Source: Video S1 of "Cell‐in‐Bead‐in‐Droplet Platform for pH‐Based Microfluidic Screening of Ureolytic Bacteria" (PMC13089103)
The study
The authors build a two-step microfluidic method to screen urea-degrading bacteria. Single bacteria are first enclosed in agarose hydrogel beads (about 40 µm across in the paper's size measurements) and incubated; the beads are later re-enclosed in droplets with urea, buffer and a pH dye, and sorted by fluorescence.

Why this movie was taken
It belongs to the description of the incubation step, before any urea assay. It is a single-panel time-lapse of many round beads, with a grey transmitted-light image and a green overlay. The green is presumably the bacteria; the paper's urease strain is E. coli DH5α carrying red fluorescent protein, so green may be a false colour, but the file gives no strain or marker. Whether the beads are in oil or water here is also not stated. The printed clock runs from 00:00 to 09:58 over 300 frames, about 2 min per frame if read as hours:minutes (units not printed). Scale bar 50 µm.

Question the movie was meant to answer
What happens to the bacteria during incubation with the agarose beads, and where are they relative to the beads over time?

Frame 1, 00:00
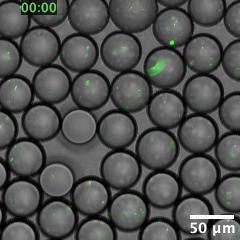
Each agarose bead is a roughly 45 pL growth chamber. Agarose pores are generally much narrower than a bacterium, so a set gel should hold a cell where it was trapped while nutrients, oxygen and wastes diffuse through. A dividing cell then pushes its daughters against the gel and builds a clonal microcolony, the biomass a later urea assay would need. If the beads sit in oil, as their heavy dark rims suggest, each also has a finite nutrient supply and the oil confines the cells. In water, colonies near the surface could break out and seed the surroundings. The roughly ten hours to come, if the clock reads hours and minutes, test whether the cells grow, stay put or escape.

At the start, the population looks sparse and unevenly distributed. Many beads hold a few faint points of presumed bacterial signal, others none detectable, and little lies between beads. Random loading would give such variation, but several points per bead need not mean several cells, since faint ones may be background. One bead holds a bright streak some 20 µm long, too large for one ordinary rod: perhaps a cluster, a filament or a cell that moved during exposure. Another has a compact bright spot at its edge. Growth cannot be judged yet.

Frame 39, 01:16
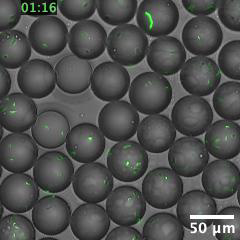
The bacteria appear to remain associated with their beads, without yet building obvious microcolonies. Several beads now show discrete short, rod-like signals where only faint points were visible. The clearest gain is in one bead with a central cluster and in another near the open gap. Division could contribute: well-fed E. coli can double in 20 to 30 minutes at 37 °C. But the bead rims thinned as the signals sharpened, so a focus shift could reveal existing cells, and I would not call this growth yet.

The bright streak has resolved into a curved, filament-like object. It turned early, probably with its bead, then held its shape at about 20 µm. That fits a gel-held filamentous cell or a fibre better than a moving cell, but shows no clear elongation.

The gaps remain almost free of signal, so there is no clear escape, although a few points lie at bead margins. The fading rims also make my earlier inference of oil less secure.

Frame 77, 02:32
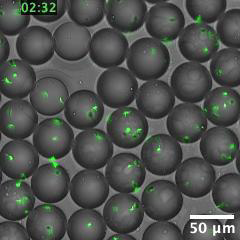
The bacteria now appear to be growing into microcolonies. In many beads, faint points and short rods have become larger, brighter patches at the same places in their bead, while the bead rims changed little, so a focus shift is a weaker explanation than before. That is what gel-held division should produce, as daughters stay packed beside their parent. Several separate patches in one bead suggest several founders, although daughters displaced before the gel set could look similar. Some beads remain without detectable signal, as random loading predicts.

Growth at bead surfaces is no longer fully contained: a faint signal where two beads meet expanded steadily into a bright patch bridging them, and another margin colony now bulges outward. Probably cells near the surface push through the thin gel, but the open gap shows no spreading cells.

One bead beside that gap turned repeatedly, carrying its colonies in and out of view, so its earlier apparent gain may have been partly rotation. The filament's bead drifted out of view.

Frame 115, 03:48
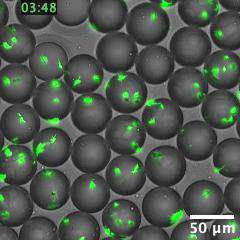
The bacteria keep building compact microcolonies. Many patches have grown broader and brighter where they sat in their beads, including one near a bead's upper margin, as expected if the gel holds daughters beside their parents. Followed bead by bead, the signal nearly triples, a doubling time of roughly 50 minutes. Some colonies look spiky, probably because dividing rods push along paths of least resistance in the gel. Separate patches within a bead grow independently, which favours several founders and means not every bead is clonal.

The patch bridging two beads parts between 03:02 and 03:06, as the lower bead turns over. The upper bead keeps its half. The turn brings an elongated patch and a spiky cluster into view on the lower bead; the elongated patch is probably its half, previously seen edge-on. So the bridge was probably two facing margin colonies or one weakly joined colony, not a lasting link. Rotation also explains some apparent new colonies elsewhere.

Margin colonies now protrude into the gaps, one strongly from a bead that drifted into view, yet cells do not visibly disperse. Several neighbouring beads still show no colony, so cross-seeding is not evident.

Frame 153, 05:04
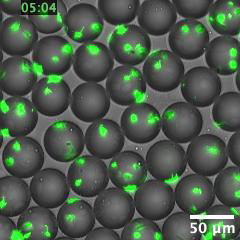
The bacteria are still adding biomass mostly within existing microcolonies, which look fuller and less spiky. Several colonies broadened while keeping their place in the bead, including paired interior colonies and one near a bead's upper edge. Continued division probably fills the spaces between protruding rods, although turning beads also change a colony's outline.

The pair of facing margin colonies gives a test of attachment. The two beads counter-rotated as if rolling on each other, so their colonies met, briefly looked like one mass, then separated, each still on its own bead. That supports two colonies anchored in gel, probably by embedded cells, rather than a bridge, though transfer of a few cells would be missed.

Another margin colony has swelled into a gap and reached the neighbouring bead, so containment is leaking locally. Yet the gaps hold no spreading cells and several beads stay dark, even beside colonised ones. Faint points in one such bead have not grown, suggesting background or non-dividing cells.

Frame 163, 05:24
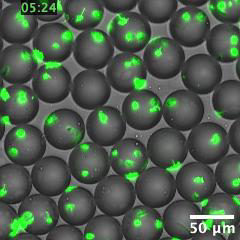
The bacteria remain anchored in their beads, and this interval tests that attachment while showing slow growth. The whole packing drifts together by roughly a third of a bead diameter, and colonies travel with their beads. Even the large margin colony protruding into the open gap moves with its bead and sheds no visible cells, so its exposed cells are probably still rooted in gel or stuck to one another.

Biomass gain is small. Followed bead by bead, the projected signal rises about 12% in 20 minutes, in nearly every bead with colonies. That would be a doubling time of about two hours, much slower than before, although the brightest parts of the display are saturated and could hide some gain. Two colonies changed from spiky to smooth and compact within a few minutes, too fast for division. Slight bead rotation or refocusing is likelier, which weakens my earlier idea that division was filling in the spikes. Another bead's upper colony moved about 40 degrees around its edge as it turned.

Several beads stay dark, and the colony newly visible at the field's edge came in with the drift.

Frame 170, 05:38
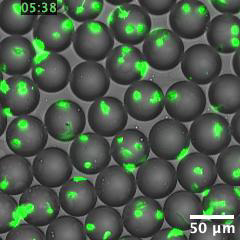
The bacteria stay anchored while their beads turn beneath them, so most of the apparent rearrangement here is rotation. One bead beside the open gap swings its large protruding colony about a third of a right angle around its edge. Its interior colonies turn the same way, as expected if all are held in one gel body. Most of this turn falls within about four minutes, too fast for growth, and the protruding colony sheds no visible cells. A bead farther across turns the opposite way more gradually, probably as neighbours roll during the packing's continuing drift.

Another bead's margin colony rotates until it meets the colony on its neighbour. They look merged, but this is contact, not evidence of fusion or rapid growth. A spiky margin colony also becomes compact as its bead turns, further supporting viewing angle over division.

Growth goes on slowly beneath this: the signal per bead rises about 7% in 14 minutes, small beside what rotation does to any one colony. Several beads remain dark, but one apparently empty bead now shows faint thin streaks, possibly filamentous cells at its surface or signal from a colony newly brought into view below it.

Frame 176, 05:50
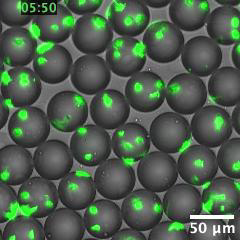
The bacteria stay anchored while several beads roll, so these 12 minutes again reveal attachment more than growth. One bead turns by nearly half a right angle, mostly in about two minutes: its upper colony and the diffuse growth at its lower side swing the same way, as expected if one gel body carries both. The bead with the large protruding colony turns the opposite way, bringing that colony against its neighbour while its interior colonies follow. Packing forces during the continuing drift probably drive this, as division could not be so fast.

The facing margin colonies that looked merged now separate between 05:44 and 05:50, each leaving with its own bead, which confirms contact without lasting fusion. At another contact, a broad mass resolves into an interior colony and two margin colonies as a bead turns, so its apparent size came partly from overlap.

The faint streaks in the otherwise dark bead swing toward its side by 05:50 and dim there without vanishing, as expected of something that turns with the bead. Growth continues slowly, with the signal per bead up about 8%. No visible dispersal follows these contacts, though single-cell transfer could be missed.

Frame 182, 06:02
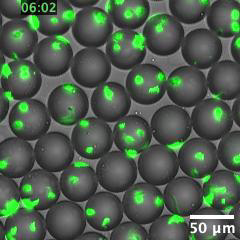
The bacteria remain fixed to beads that are rolling against one another, so colony positions change faster than division could move them. Beside the open gap, one bead turns through nearly 60 degrees, mostly in the first six minutes. Its large margin colony travels from one side of the upper edge to the other while the interior colony follows, then both slow together. The margin colony ends as a thinner crescent, probably from a changed view or squeezing past the neighbouring bead rather than cell loss, since no cells visibly scatter. The bead with diffuse lower growth turns the opposite way.

Another margin colony swings around the edge of a bead without a visible interior colony and reaches the bead below, so it belongs to the surface of the turning bead.

The faint streak in the otherwise dark bead moves back from its side and shows clearly as a thin curved line, so rotation explains its changing strength; filamentous cells at the surface remain possible. Any biomass gain over these 12 minutes is only a few percent per bead, within the scatter that rolling produces.

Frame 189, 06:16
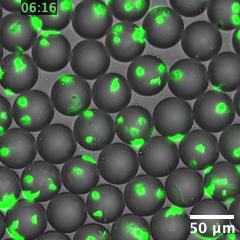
The bacteria ride along with their beads in a brief, shared rearrangement, so the interval mainly tests how firmly they are anchored. Several beads turn mostly within about four minutes (06:08 to 06:12), far faster than division could move colonies. One bead's two colonies swing together by nearly half a right angle while keeping their spacing, as expected for cells locked in one gel body. In a nearby bead, the margin colony first edges backward, then reverses, with its interior colony following. Such an abrupt reversal fits shifting contact forces in the drifting packing, not bacterial motility.

Another margin colony, carried between two beads, changes from a wedge to a thin strip without visibly scattering cells. It has probably been turned edge-on or squeezed, which a cohesive cell mass could survive.

The curved line in the otherwise dark bead persists, so filamentous cells remain possible, but a fibre is not excluded. Many beads remain dark, and the bright growth along the lower border is largely drifting into view. Growth is nearly over in the beads that can be followed: their signal rises only about 3% in 14 minutes.

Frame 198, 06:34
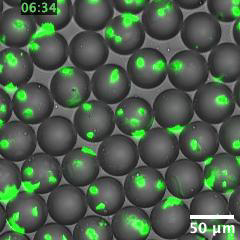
The bacteria stay locked in their gel while another burst of bead rolling rearranges their colonies, mostly between 06:28 and 06:32. In a bead beside the upper gap, the protruding margin colony and two interior colonies all turn about half a right angle in the same direction. That the exposed cells follow so quickly, with no visible shedding, implies they are still tied to the gel-held mass. Several separated beads turn at about the same time, suggesting a jolt through the packing rather than anything the cells do.

Rotation also changes the apparent colony count. Two colonies in one bead merge into one patch over several minutes while the third stays put, and elsewhere a faint lower patch vanishes as the interior colony lengthens. Both probably reflect tilting that stacks or hides colonies, so one view can undercount founders.

The faint curved line shows two parallel edges, so it may be a thin flat colony seen obliquely, a looped filament or a fibre. Other beads remain dark. Followed bead by bead, colony area and signal no longer change (within about 4%), so expansion has practically stopped; saturated display could still hide denser packing.

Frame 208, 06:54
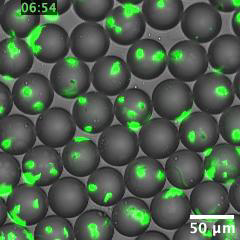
The bacteria hold to their own beads through another jolt in the packing, mostly between 06:50 and 06:54, when several beads turn together. At the upper edge of the packing, a bead turns early, so its margin colony becomes a long band joined in view to its upper neighbour's colony. When the upper bead then pulls away, the mass splits and each bead keeps a piece. The large crescent left on the lower bead fits cells rooted in gel, though a few cells could have changed beads unseen.

In one bead toward the lower border, a faint patch with a dark centre gradually separates from the interior colony. It is probably the same faint patch that earlier lay at the bead's lower side, carried round beneath the colony and out again by rotation; this is too fast for division to have built it. Whether the patch is a separate founder is unclear.

The faint curved line tilts with its otherwise dark bead, so it is attached to or embedded in the gel. Many beads stay dark. Colonies in the followed beads neither expand nor brighten over these 20 minutes.

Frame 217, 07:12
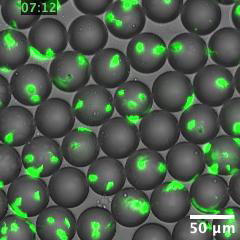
The bacteria stay rooted in their own beads through the sharpest jolt so far, mostly between 07:08 and 07:12, too fast for division. The upper bead whose crescent colony earlier pulled free turns by roughly 70 degrees, carrying the crescent from its side to its lower edge. The touching bead below turns the opposite way, as gears would, swinging its upper colony and diffuse lower growth together. A third bead carries its two colonies to opposite sides with their spacing nearly unchanged, as expected in one gel body. The crescent leaves no visible trail, so its cells probably hold to the gel and to one another.

In the otherwise dark bead, the faint curved line disappears between 07:04 and 07:06 as the bead's small surface marks shift, and a thin signal lies at its lower margin at once. Rotation probably carried a flat structure to the edge, where it is seen edge-on; a thin colony, filamentous cells or a fibre all remain possible.

Many beads stay dark, and the followed beads show no net growth over 18 minutes; the thin curved layer along a lower bead's edge was partly exposed by drift.

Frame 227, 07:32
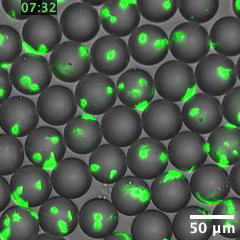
The bacteria keep their places in the gel while bead turns now come one after another, suggesting local slipping at bead contacts as the packing drifts rather than a single jolt. A bead with two colonies turns first, by about 30 degrees before 07:16. Another then turns roughly 45 degrees between 07:22 and 07:26, its two interior colonies and lower margin colony swinging together. Between 07:28 and 07:32, a heavily colonised bead turns and carries its margin growth into contact with a dark neighbour. No cells visibly spread from that contact, though transfer of a few would be missed.

An elongated interior colony becomes compact and ring-like in about four minutes, most simply a tilt that shows it end-on.

The thin signal on the otherwise dark bead briefly juts into the gap at 07:22, then lies closer to the margin. This favours something at the bead's surface, but not cells over a fibre. The signal per bead stays level over 20 minutes, so these colonies are moving without growing.

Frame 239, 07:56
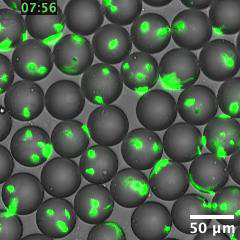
The bacteria turn out to hold more surface biomass than edge-on views showed. On a bead without a visible interior colony, a margin colony first swings slowly around the lower edge as a narrow wedge. Between 07:54 and 07:56 it becomes a broad patch with a thin trailing streak across the bead's face. Division cannot do this in two minutes; the bead probably tipped a flat surface colony toward the viewer, although release from squeezing between beads could have helped it spread. This supports the earlier edge-on reading of thin strips and crescents.

That change belongs to a sudden repacking that opens a gap among several beads. Nearby colonies turn with their beads, including a two-colony bead whose patches swing together by roughly 60 degrees. Another bead's large protruding colony had already turned from bottom to side between 07:44 and 07:46. The new gap shows no scattered cells, so the surface growth remains cohesive and attached, though single escapees could be missed. Apart from such views, the signal per bead is level.

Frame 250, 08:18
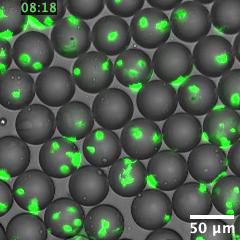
The bacteria remain anchored through a larger repacking, which also tests the view-angle idea. The broad surface patch on the bead without a visible interior colony narrows to a wedge by 07:58, widens partly at 08:00 and narrows again. Such quick reversals favour a flat colony tipping toward and away from the viewer, and weaken spreading after release from squeezing.

A smaller bead's margin colony jumps from one side to the opposite upper edge between 08:00 and 08:04, then travels on to the lower edge by 08:18. It faces an open gap on the way yet sheds no visible cells. Nearby, a bead's two opposed colonies turn together, fastest between 08:10 and 08:14, as expected in one gel body.

A diffuse colony sharpens by 08:10 into branching spikes across its bead. Tilt or refocusing probably exposed dividing rods that had pushed along weak paths in the gel or at its surface. In a lower bead, three patches become four as it turns, again showing that one view can undercount colonies. The followed beads show no net gain, though the tipping of surface colonies makes their signal noisier here.

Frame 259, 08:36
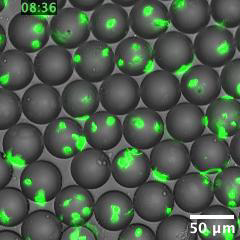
The bacteria stay anchored through another repacking, and the branching colony now gives a clearer test of viewing angle. At 08:20 it still stretches across its bead as a spiky sheet. By 08:24 it has swung toward one side and shortened, and by 08:30 it is a compact mass with a thin curved strand at the bead edge. Neighbouring colonies keep similar sharpness throughout, so tilt explains this better than refocusing. Its spikes are probably part of a flattened colony near the bead surface, seen partly end-on here, though squeezing cannot be excluded.

Two other beads turn mostly between 08:24 and 08:28: one carries its two interior colonies around together by roughly 70 degrees, and the other swings its margin colony about 50 degrees with its interior patches. As the beads close up, another margin wedge becomes a crescent. No cells visibly scatter, and many beads remain dark despite new contacts. The signal per bead varies by only about 5% over 18 minutes, no more than the change of view can produce.

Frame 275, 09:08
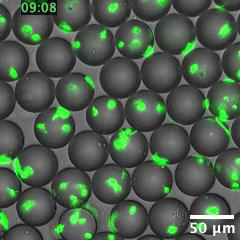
The bacteria remain rooted in their beads as another burst of rolling turns neighbouring beads in opposite senses. Between 08:46 and 08:52, one bead carries its large margin colony from its side to its top while two interior colonies turn with it, by roughly 80 degrees. The bead below turns the other way. An adjoining two-colony bead turns by 08:46 and swings back by 08:58, the pair keeping their spacing. Such reversal fits changing contact forces, not motility.

Around 08:58 the large margin colony appears joined to a strip on the bead above. By 09:08 the beads have parted and the strip has swung to the upper bead's far side, so contact again leaves no lasting bridge, although a few cells could have transferred.

An otherwise nearly dark bead carries a thin curved strand along its lower edge. The strand breaks from the growth on the bead below at 08:56, swings back by 08:58, then moves to the upper side between 09:02 and 09:04. It belongs to its bead, but could be an edge-on colony, filamentous cells or a fibre. The opened gaps show no obvious dispersal. Thirty-two minutes would allow growth, yet the followed beads keep the same signal and colony area, so growth has stopped or nearly so.

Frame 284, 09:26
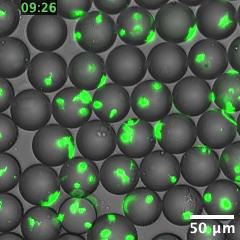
The bacteria stay rooted through one of the largest rolls so far. One bead's crescent and interior colony travel from its left side, under its lower edge and up to its right side, roughly 150 degrees, with the biggest steps before 09:12 and between 09:20 and 09:24. They stay joined in view throughout, as expected of one gel-held mass breaking through the surface.

Early in this roll the crescent meets a large margin colony on a neighbour. By 09:16 they have parted cleanly and each bead keeps its mass, so exposed cells probably hold to one another more firmly than to another bead's colony, though a few could have transferred.

A margin wedge elsewhere jumps from upper left to lower right between 09:20 and 09:24 while its faint interior patch stays put, probably because that patch lies near the rotation axis.

A faint haze between lower beads might suggest shed cells, but it moves with its bead, favouring attached, out-of-focus growth. Net growth is not detectable in the followed beads.

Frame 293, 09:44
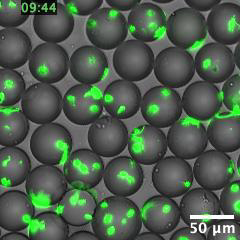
The bacteria stay fixed to their beads, and a shared back-and-forth roll now argues further against motility. A margin colony swings from its bead's left side to the top by 09:36, slips back by 09:40, then returns by 09:44. A neighbouring bead's small colony also reverses briefly around 09:38 before reaching the right side, so shifting contact forces probably drive both.

The nearly dark bead carries its thin strand from its upper right to its top by 09:28, against the neighbour's bright margin colony. The two look continuous, but the strand was seen on this bead earlier, so contact is likelier than growth across the gap. By 09:42 it shows two edges, like a narrow loop, so it may be the rim of a flat surface colony as well as a looped fibre.

A lower margin wedge moves beneath its bead and becomes a broad, frayed patch, again fitting a flat surface colony tipped toward the viewer. A larger bead drifting into view holds at least five patches; its greater volume probably captured more founders, though daughters displaced before gelling remain possible. The few beads that can still be followed show no net growth, and no obvious dispersal appears.

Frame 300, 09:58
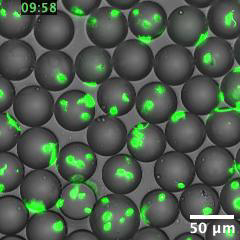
The bacteria end the movie still rooted in their own beads, even through a last burst of rolling. One bead's margin colony presses against a neighbour's large one by 09:52, looks continuous with it through 09:56, then comes away by 09:58 on its own bead. Its interior patch turns with it by roughly 70 degrees, so the join was contact, not fusion, though a few cells could have transferred. The bead just below rolls the opposite way, mostly after 09:54, its two colonies keeping their spacing. A spiky mass near the lower border becomes a compact spot as its bead tips, again a view effect. On the nearly dark bead, the strand opens into an oval loop from 09:46 to 09:50, then narrows again: probably the rim of a flat patch at the bead surface, though a looped fibre is possible.

Over the whole movie, trapped cells build attached microcolonies, fastest in the first three hours, and surface colonies protrude without obvious dispersal. From about 06:15 the followed beads gain no more signal or colony area. Beads still dark after repeated contacts argue against frequent cross-seeding, but beads with several separate colonies are probably not clonal. What stops growth, perhaps nutrient or oxygen limits, is not shown.

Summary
Agarose holds trapped bacteria in place while nutrients and wastes diffuse, so dividing daughters pile up as attached microcolonies. At 00:00 many beads held only faint points, and by 01:16 short rods were visible, though refocusing may have contributed. From 01:16 to 02:32 the signal in individually followed beads rose about sixfold, a doubling time near 30 minutes. It then slowed: about threefold to 03:48, 1.6-fold to 05:04 and 1.4-fold to 06:16. By 05:04 many beads held compact interior colonies, and others carried margin colonies that protruded into gaps. After about 06:15 neither signal nor colony area per bead rose further. From 05:24 to 09:58 the beads drifted and rolled, so most apparent rearrangement was rotation. Colonies turned with their beads, and touching margin colonies later separated without visible scattering.

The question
Largely answered. The presumed bacteria grow into microcolonies for about six hours, then stop expanding. They remain associated with individual beads, some inside and others at the surface and protruding. Containment is therefore incomplete, but no obvious population spreads through the gaps. Of 58 beads followed for at least 80 minutes, 19 still had no interior colony when last followed. The ten that went from dark to colonised were all in view in the first hour or so, as expected of founders becoming visible. In other work, none of 1,000 empty agarose microdroplets cultured in contact with E. coli-bearing ones in oil became colonised (PMC13170335). Drift of about five bead diameters means the first and last frames do not follow the same beads. Rotation and a single view blur colony counts and depth. The movie cannot establish cell identity, viability, single-cell founding, rare transfer between beads or urease activity.

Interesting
1. Growth gives way to a plateau. Colonies growing at the early rate from 05:24 to 09:58 would widen about eightfold; they did not. Beads with one and with four patches levelled off at similar times, mostly 05:10 to 06:10, but at different totals, so a fixed private ration per bead is not the obvious limit. Shared oxygen, acid or nutrients, or gel pressure, could be. In larger agarose beads, final E. coli colony size fell as founders increased, attributed to limited resources (PMC10058504). About a fifth of colony pixels are near display saturation, so density gains may be hidden. Fairly sure of the plateau, not its cause; test with calibrated confocal volumes, fresh medium and softer gel.

2. Surface colonies form cohesive wedges or sheets that survive rolling contacts. Between glass and agarose, E. coli first spreads as a flat layer and later invades the gel (PMC4208374); a bead surface may favour flat growth similarly. Gel-rooted cells, adhesion, or a thin water film under oil could hold them. Attachment is well supported, its mechanism is not. Test by staining the phases, comparing oil with water, using adhesion mutants, and mixing differently labelled strains.

3. Several beads hold separate colonies beside dark beads. Multiple founders are likely, which would compromise clonality; displaced daughters or one branching colony could mimic them. Agarose droplets loaded at random approach Poisson occupancy, best at small size (PMC13038637). Moderately sure; test with two-colour loading, early three-dimensional tracking, and founder counts against Poisson predictions scaled to bead volume.

